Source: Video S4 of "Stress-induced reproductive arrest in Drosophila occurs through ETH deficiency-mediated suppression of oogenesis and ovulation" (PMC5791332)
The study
The authors ask whether the peptide ecdysis triggering hormone (ETH) acts on the adult female reproductive tract, and how this relates to egg production under heat or nutritional stress. They use genetics, hormone measurements, and live imaging of dissected tissue.

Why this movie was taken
It tests ETH on a dissected ovary in saline; a companion movie uses octopamine. The driver 109-53-Gal4 expresses the calcium sensor GCaMP6S in the ovary epithelium (brighter when calcium rises). Females were group-raised and imaged at day 5. ETH is added during the recording to 10 µM; per the caption an orange arrow marks the addition and red arrows mark the ovary base. Single wide-field view, in false colour: no key is visible, but black and dark blue appear to be low signal and cyan to green higher. Methods give 4 images per second and a field of about 172 by 130 µm; playback is 8X. No clock or scale bar is visible in the first and last frames.

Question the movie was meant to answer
Do epithelial calcium signal and tissue movement or position change after ETH is added, and if so when and where?

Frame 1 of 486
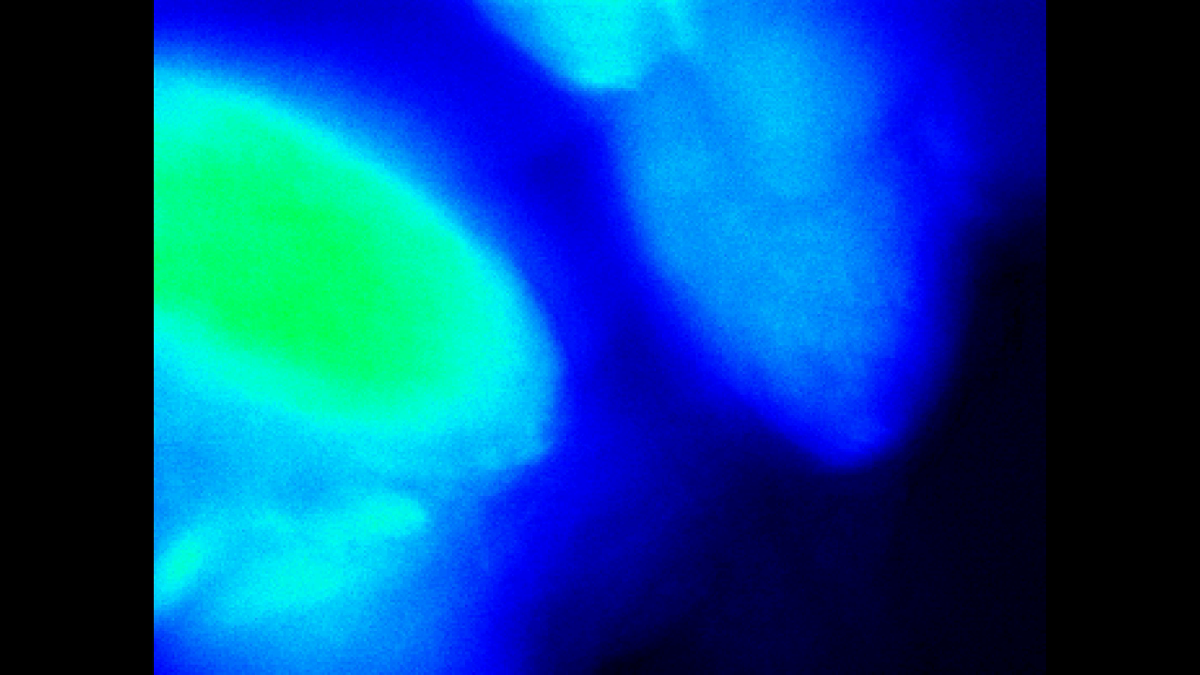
The dissected ovary appears to be at its pre-stimulus baseline, as no addition arrow is visible. A fly ovary bundles ovarioles, tubes in which follicle cells surround each developing oocyte. Contractile muscle sheaths wrap the ovarioles and the whole ovary, and mature eggs leave at the base into the oviduct. In earlier work, octopamine from reproductive-tract neurons stimulates ovary contraction and acts on mature follicle cells, where calcium rises help trigger follicle rupture and ovulation.

ETH, best known as the Inka-cell peptide that drives molting behaviour, is about to be tested as an upstream signal. If it acts through octopamine neurons whose endings survive dissection, the epithelium should respond secondarily; receptors on the tissue itself would allow a direct response. This movie alone may not separate them.

GCaMP6S already gives uneven resting signal: strongest in a large, smooth oval body, probably a late egg chamber, and weaker in the neighbouring lobe that tapers to a blunt tip in the saline. In wide-field, thickness, sensor expression and yolk autofluorescence also contribute, so the oval is not necessarily higher in calcium. Changes within each region will matter. One frame cannot show whether the tissue is already contracting spontaneously, and without the red arrows I cannot firmly place the base.

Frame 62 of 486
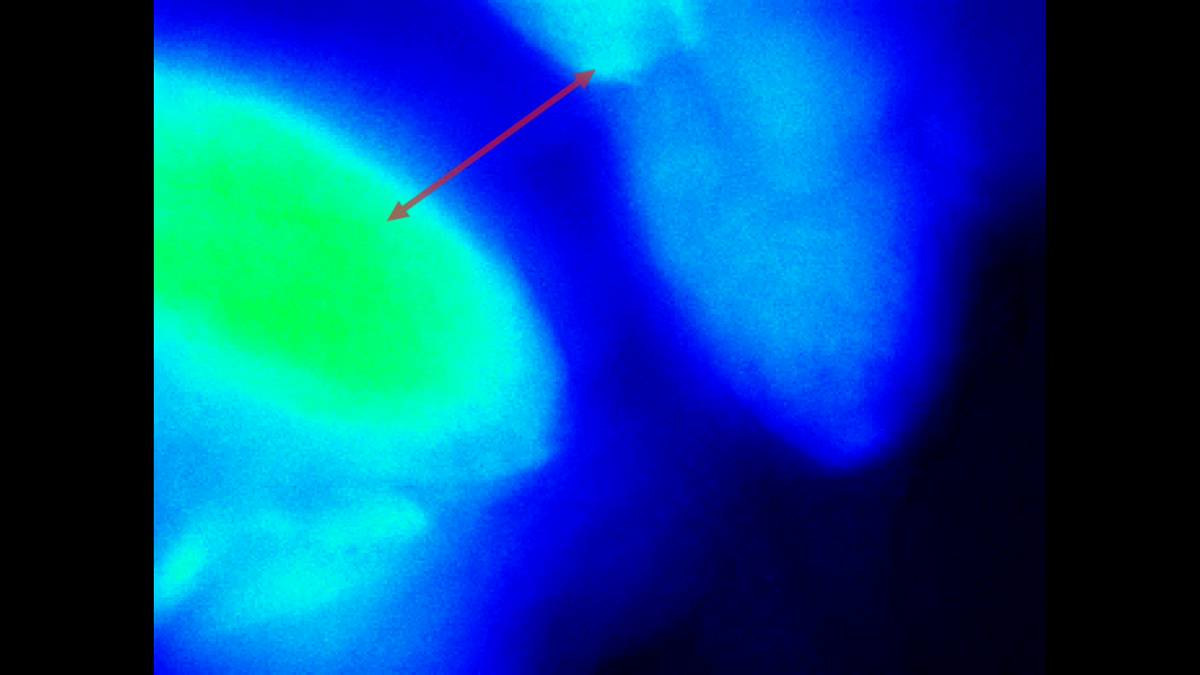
The ovary stays at rest: no orange arrow has appeared, so this is still the period before ETH. GCaMP6S remains steady in the oval body, the tapering lobe and the brighter tissue beside them, with no flash or travelling wave, so the sensor-expressing epithelium shows no detectable calcium event. The muscle sheath makes no obvious contraction either. The tissue outlines shift by only a micron or two and keep their shapes, which fits slow drift or weak muscle tone. This quiet baseline makes a later response easier to separate from spontaneous activity, although the interval is probably only about 15 seconds if each movie frame is one acquired image.

The red arrow now provides the landmark missing earlier: the ovary base includes the cleft between the oval body and the neighbouring bright tip. If sheath muscle later shortens, probably pulling on the egg chambers, that separation should change.

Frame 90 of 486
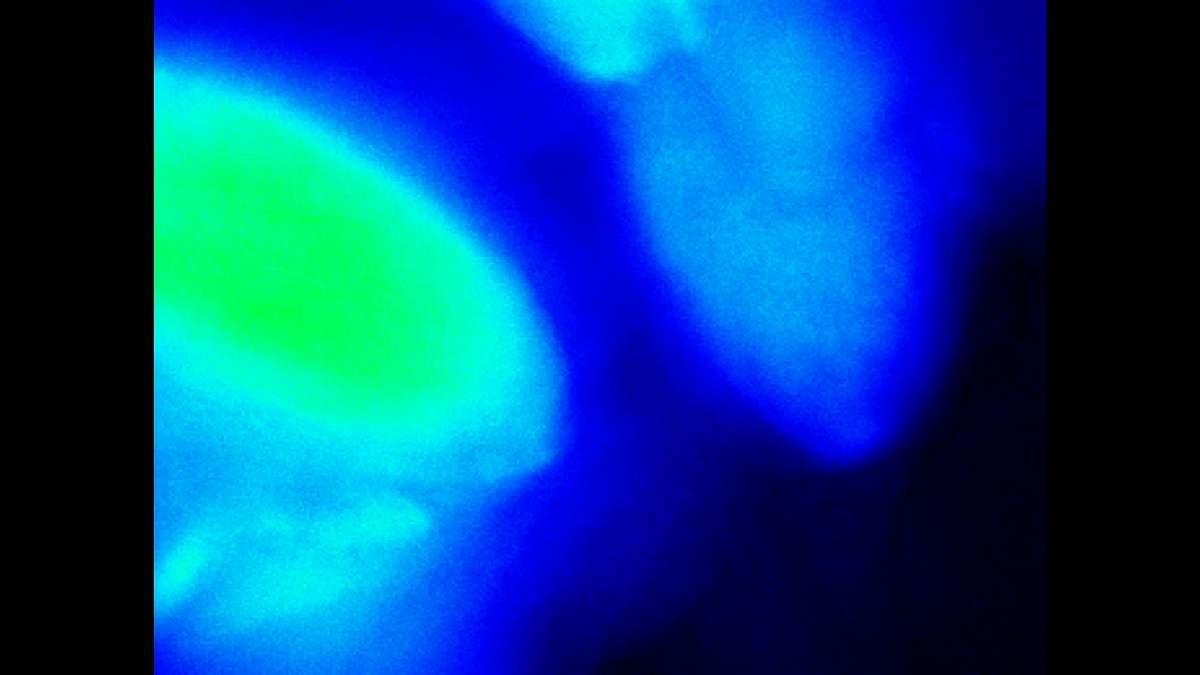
The ovary shows no response over this interval, and no orange arrow has marked ETH addition, so this is still the pre-stimulus baseline. GCaMP6S signal keeps the same level and pattern in the oval body, the tapering lobe and the tissue at the base, giving no sign of an epithelial calcium rise. The cleft at the base also keeps its width, so the muscle sheath is not visibly pulling the egg chambers together.

Recording stays live while the red arrow fades: the image grain is renewed in every frame, and the lobe's tip keeps creeping back, by just under a micron in about seven seconds. The stillness is therefore real, and the baseline now covers about 22 seconds if each frame is one acquired image. It need not mean that the muscle is silent for good. In other work, isolated ovaries contract without any stimulus, in bouts that recur every 0.3 to 2.5 minutes (PMC1526757). The resting cleft width remains the reference for any later contraction.

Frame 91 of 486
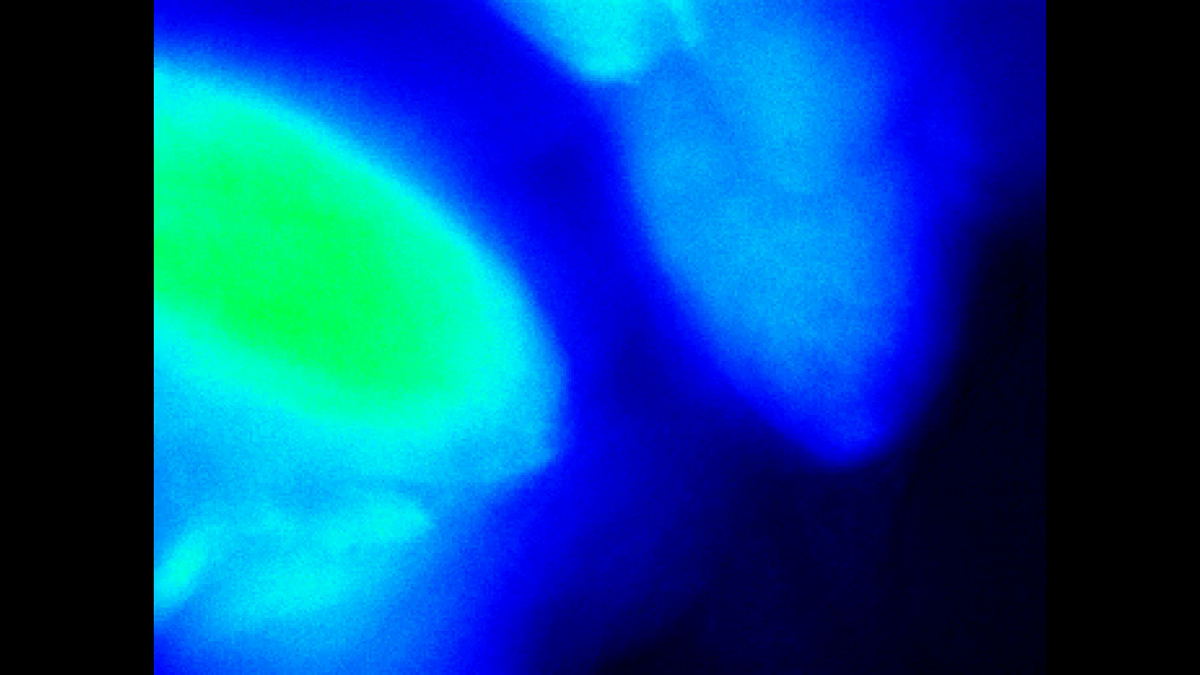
The ovary stays at rest across this single frame step, with no sign of ETH addition yet. GCaMP6S holds the same level and pattern in the oval body, the tapering lobe and the tissue at the base. The cleft keeps its width, so neither an epithelial calcium rise nor a sheath contraction is visible. The tiny differences along the tissue edges and in the grain of the signal are no larger than the earlier drift and flicker.

The step probably covers about a quarter of a second if each frame is one acquired image. GCaMP6S typically takes a few hundred milliseconds or more to brighten fully, so this interval rules out only an abrupt, large change.

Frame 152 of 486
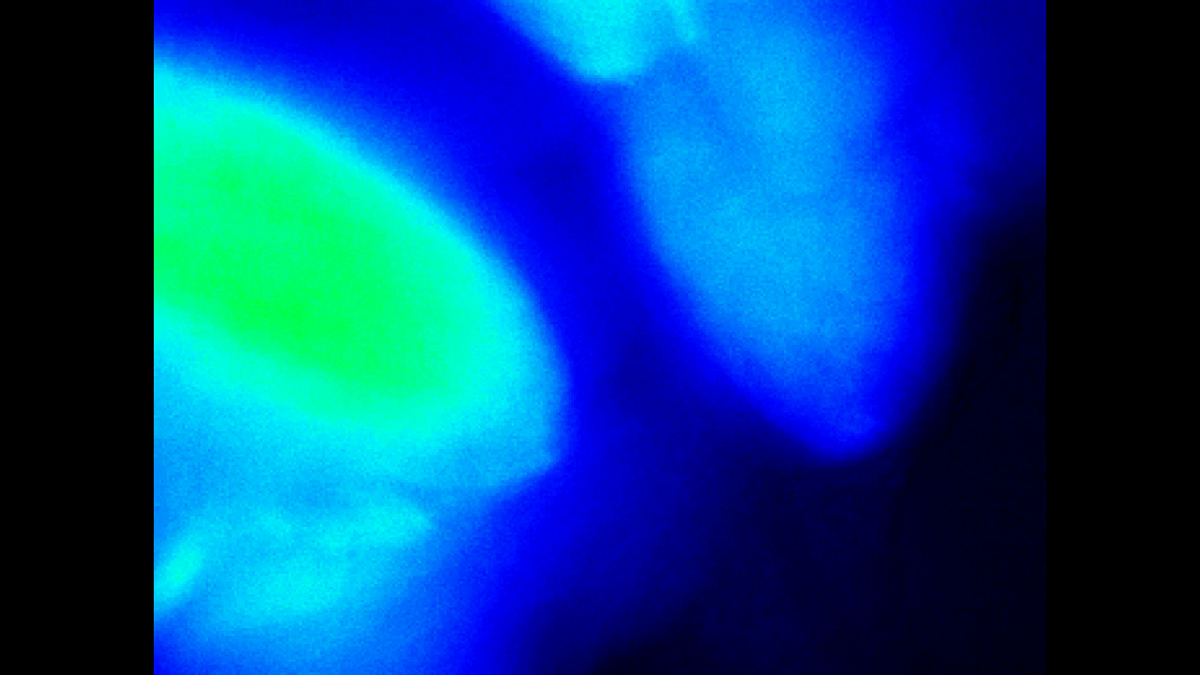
The ovary remains essentially at rest, and I see no sign that ETH has been added. GCaMP6S keeps its level and pattern in the oval body, the tapering lobe and the tissue at the base, so the epithelium shows no sustained calcium rise or spreading wave. This stretch probably adds about 15 seconds of baseline, long enough for GCaMP6S to report a lasting increase, though a brief or weak local transient could be missed.

The tapering lobe's tip ends about a micron farther back, while the cleft at the base is nearly unchanged. That shift is within the earlier drift, so it could be slight settling or resting muscle tone and is not evidence of a contraction. The baseline, now near 38 seconds, still cannot tell a quiet, healthy ovary from an unresponsive one, and it is short enough to fit inside a gap between spontaneous bouts. Movement after ETH will therefore be suggestive, but a saline-addition control would be needed to tie it firmly to the peptide.

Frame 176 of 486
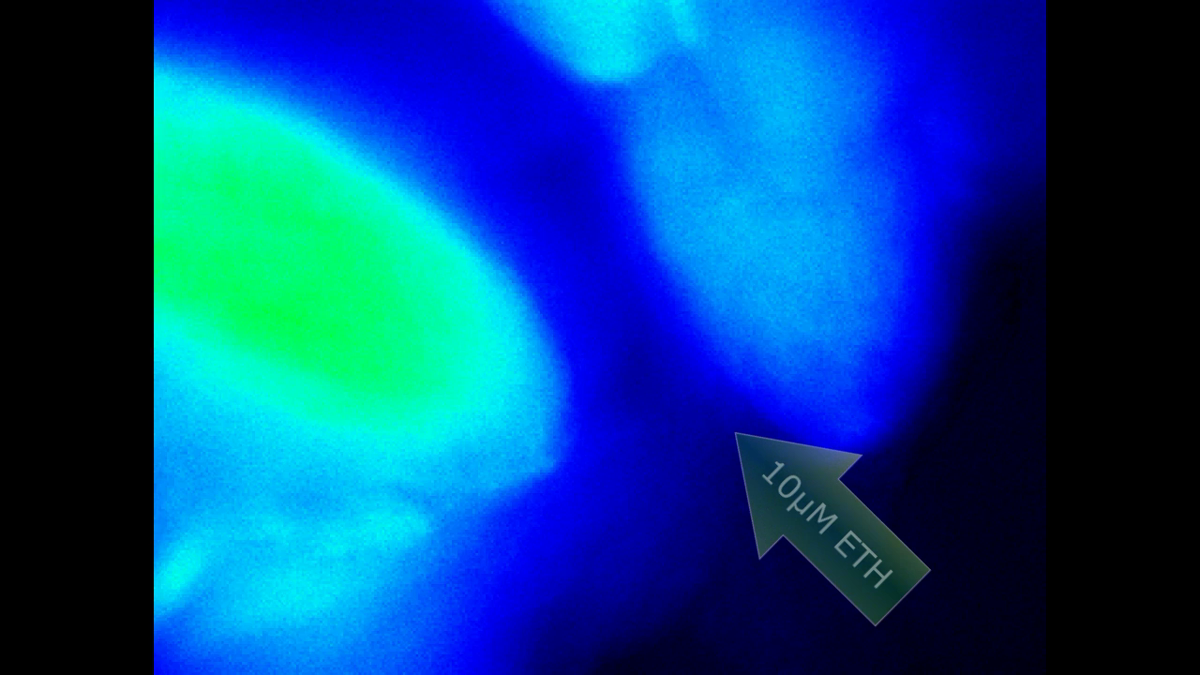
The ovary is now being exposed to ETH, as the 10 µM addition arrow fades in near the tip of the tapering lobe, but the tissue has not visibly responded. GCaMP6S keeps its resting level and pattern in the oval body, the lobe and the tissue at the base, so the epithelium shows no clear calcium rise. The cleft keeps its width, giving no sign of sheath contraction. The arrow partly covers the lobe's tip, where a small change could be missed.

A delay would not be surprising. The peptide must mix into the saline and reach its targets. ETH receptors are G-protein-coupled and, in other work, mobilise calcium (PMC8100193). If they sit on octopamine neurons, octopamine release and signalling to muscle or follicle cells would add further steps; in other work those endings lie on the outer sheath, and the ovarioles themselves have no innervation (PMC1526757). Only about two and a half seconds have passed since the arrow appeared, so this is not evidence against an ETH effect.

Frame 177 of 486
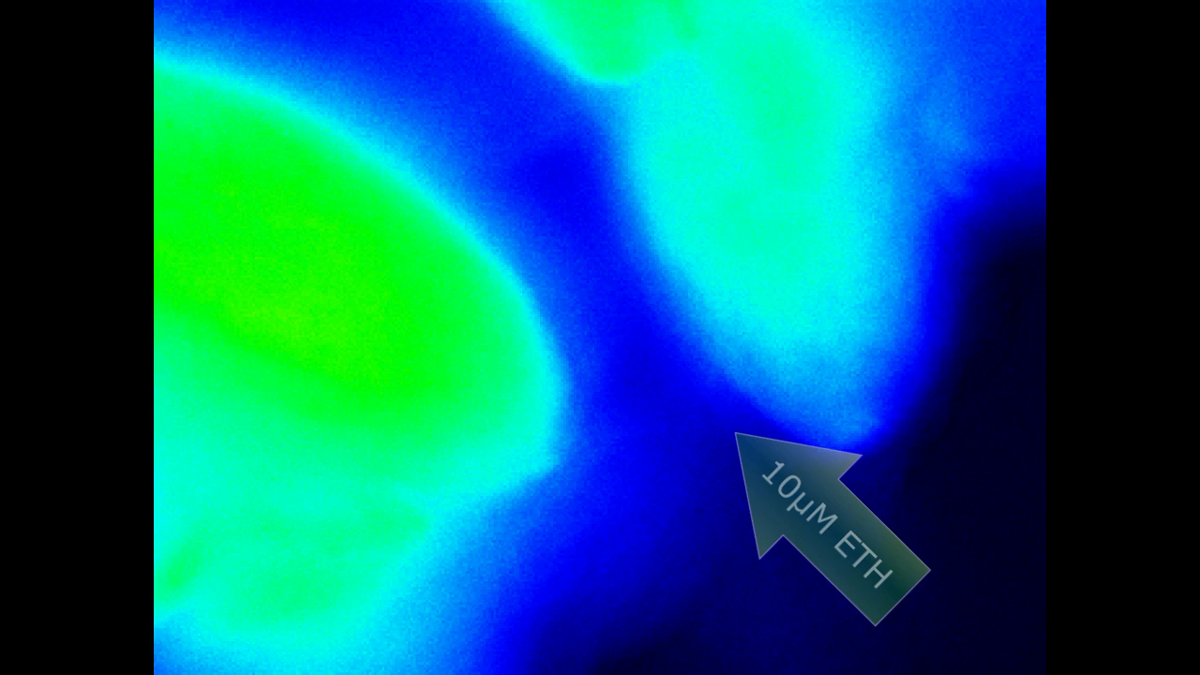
The ovary's GCaMP6S signal jumps within a single frame step, in the oval body, the tapering lobe and the tissue at the base together, while the outlines and the cleft stay where they were. This could be the first epithelial calcium rise after ETH, but I would not call it that yet. Peptide mixing into the saline and acting through receptors should probably produce a more gradual or patchy onset, and no wave or starting point is visible. The lobe, base tissue, streaked tissue and cleft haze all brighten by a similar fraction, roughly 30% on the display scale, as a change in excitation or light during addition would produce. The far saline rises only faintly, which argues against uniform added light but not against stronger excitation.

A cut could hide a slower rise, although the unchanged outlines give no sign of lost time. The sheath muscle shows no contraction. Later regional differences or decay would help separate calcium signalling from an illumination step.

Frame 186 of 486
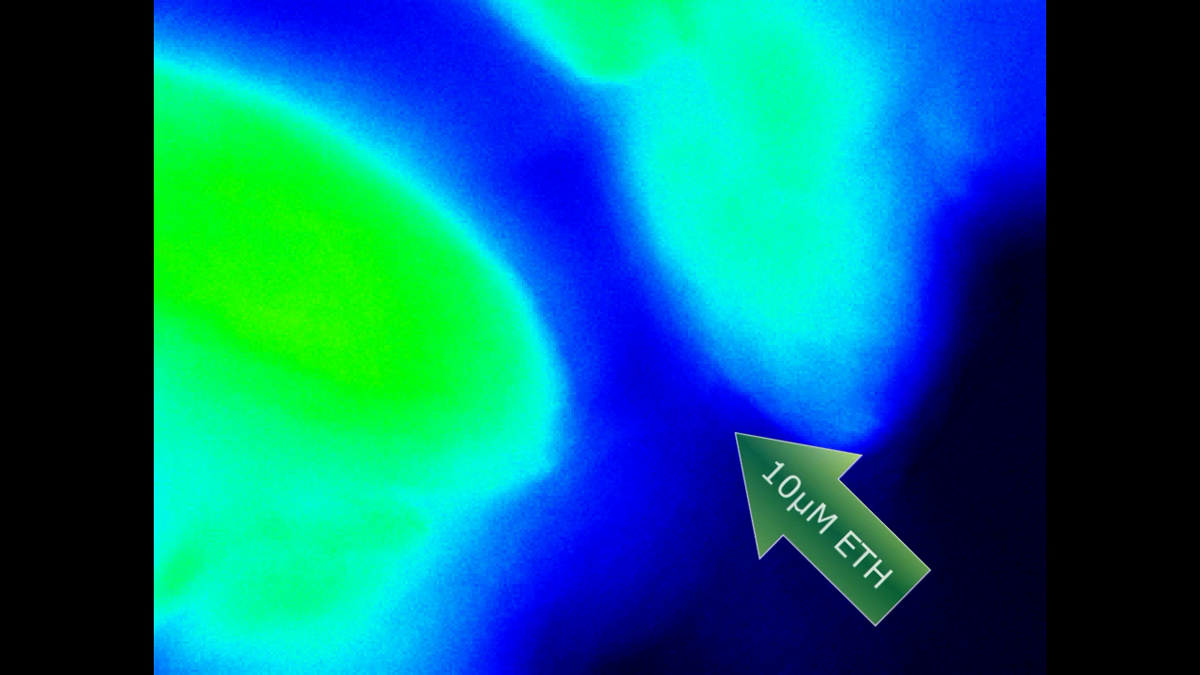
The ovary holds the higher GCaMP6S level it reached in the last step, with no clear further rise, decay or spread. The oval body, the tapering lobe and the tissue at the base keep nearly the same relative brightness. If the jump were the front of an ETH-driven calcium response, I would expect the epithelium to keep brightening or diverge by region as the peptide mixes in and reaches more receptors. A flat plateau everywhere fits a change in excitation, or a cut in the recording, somewhat better. It doesn't exclude calcium, because GCaMP6S decays slowly and this interval probably covers only about two seconds.

The outlines and cleft stay in place apart from slight edge softening, so the sheath muscle shows no contraction. The addition arrow is still strengthening, so ETH exposure is only now being marked, and this plateau may be the proper reference for any later response.

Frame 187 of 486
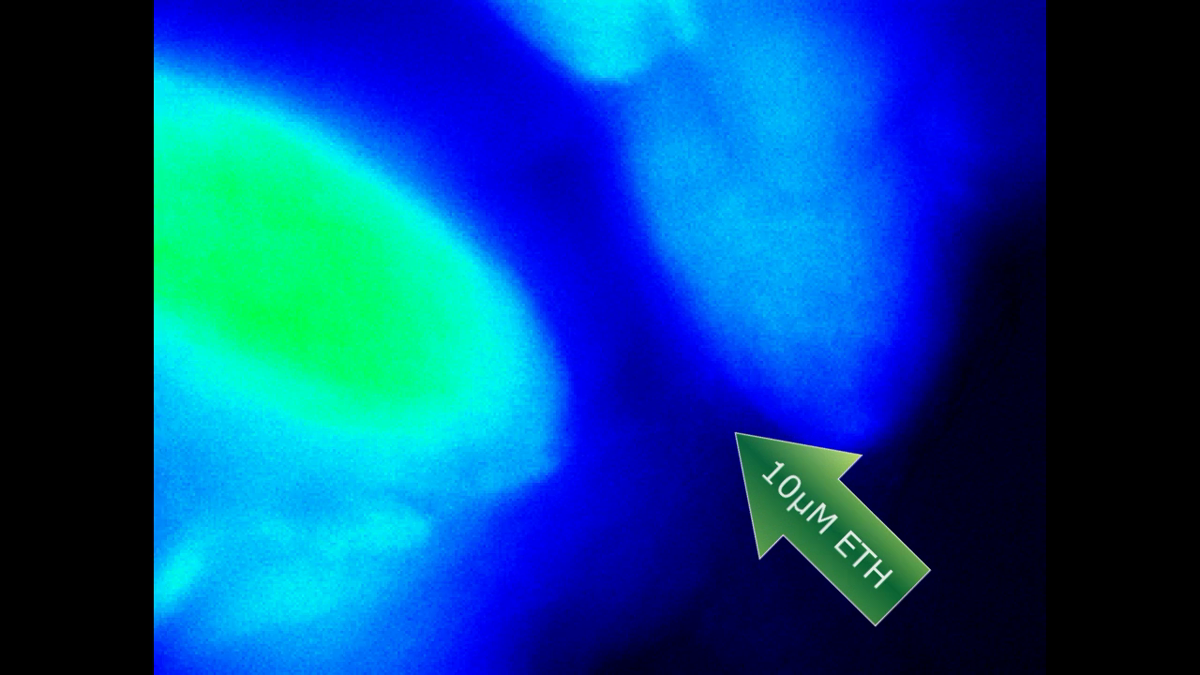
The ovary's GCaMP6S signal drops within one frame step, in the oval body, the tapering lobe, the tissue at the base and the haze around them together, and returns to within about a percent of its level before the jump. That argues strongly against a calcium response to ETH. Follicle cells must pump calcium out or back into stores, and sensors of this family then lose signal at only about one to five per second (PMC5138832), so at least a quarter of the rise should remain after probably a quarter of a second. A brief change in light or excitation while the peptide was added is more likely. The companion octopamine recording fits this: a flash lasting a similar number of frames marks its addition and fills the whole field, saline included.

The plateau I suggested as a reference should therefore be set aside. The outlines and cleft keep their positions across the drop, so the sheath muscle shows no contraction. ETH is probably only now reaching the tissue, and this lower level is the better starting point for judging a response.

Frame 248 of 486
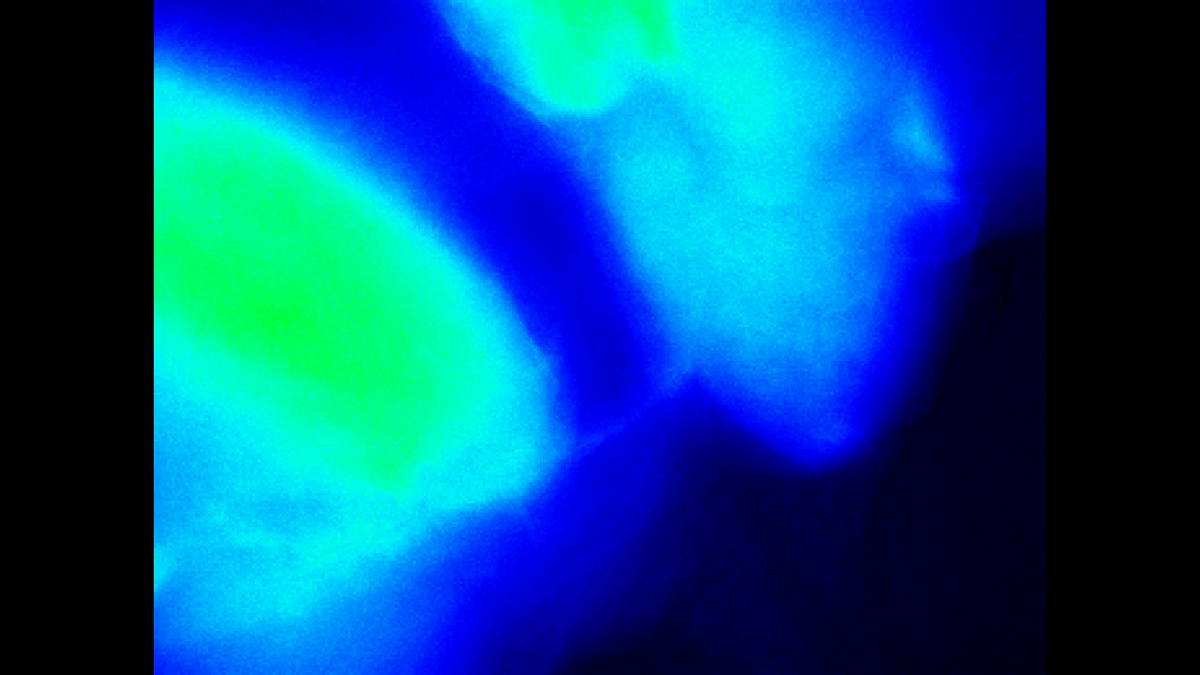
The ovary now shows its first convincing response after ETH, and it comes in two stages. If each frame is one acquired image, the base tissue starts, about seven or eight seconds into this interval, to slide slowly toward the oval body, by a few microns over some five seconds, while the lobe's tip creeps outward by two or three. Then, in the last 2.5 seconds, the movement quickens: brief twitches flash a thin strand into view across the cleft, and the lobe and base tissue shift several microns more toward the oval body, partly narrowing the cleft. A fold brightens along the lobe's far margin, and the strand, probably a sheath pulled taut by contracting muscle, now meets the lobe at a sharp notch.

GCaMP6S rises with this movement. The base tissue brightens by about a tenth during the slow slide and by nearly 30% at the end, the lobe by about 12%, and the oval body by barely 1%, while the far saline stays dark. Unlike the earlier uniform jump, this regional pattern could be an epithelial calcium rise, although bunching or movement into focus would also add signal. Calcium could rise through direct ETH signalling, octopamine release or stretch. Brightness and position change together, so the sequence does not show which one drives the other.

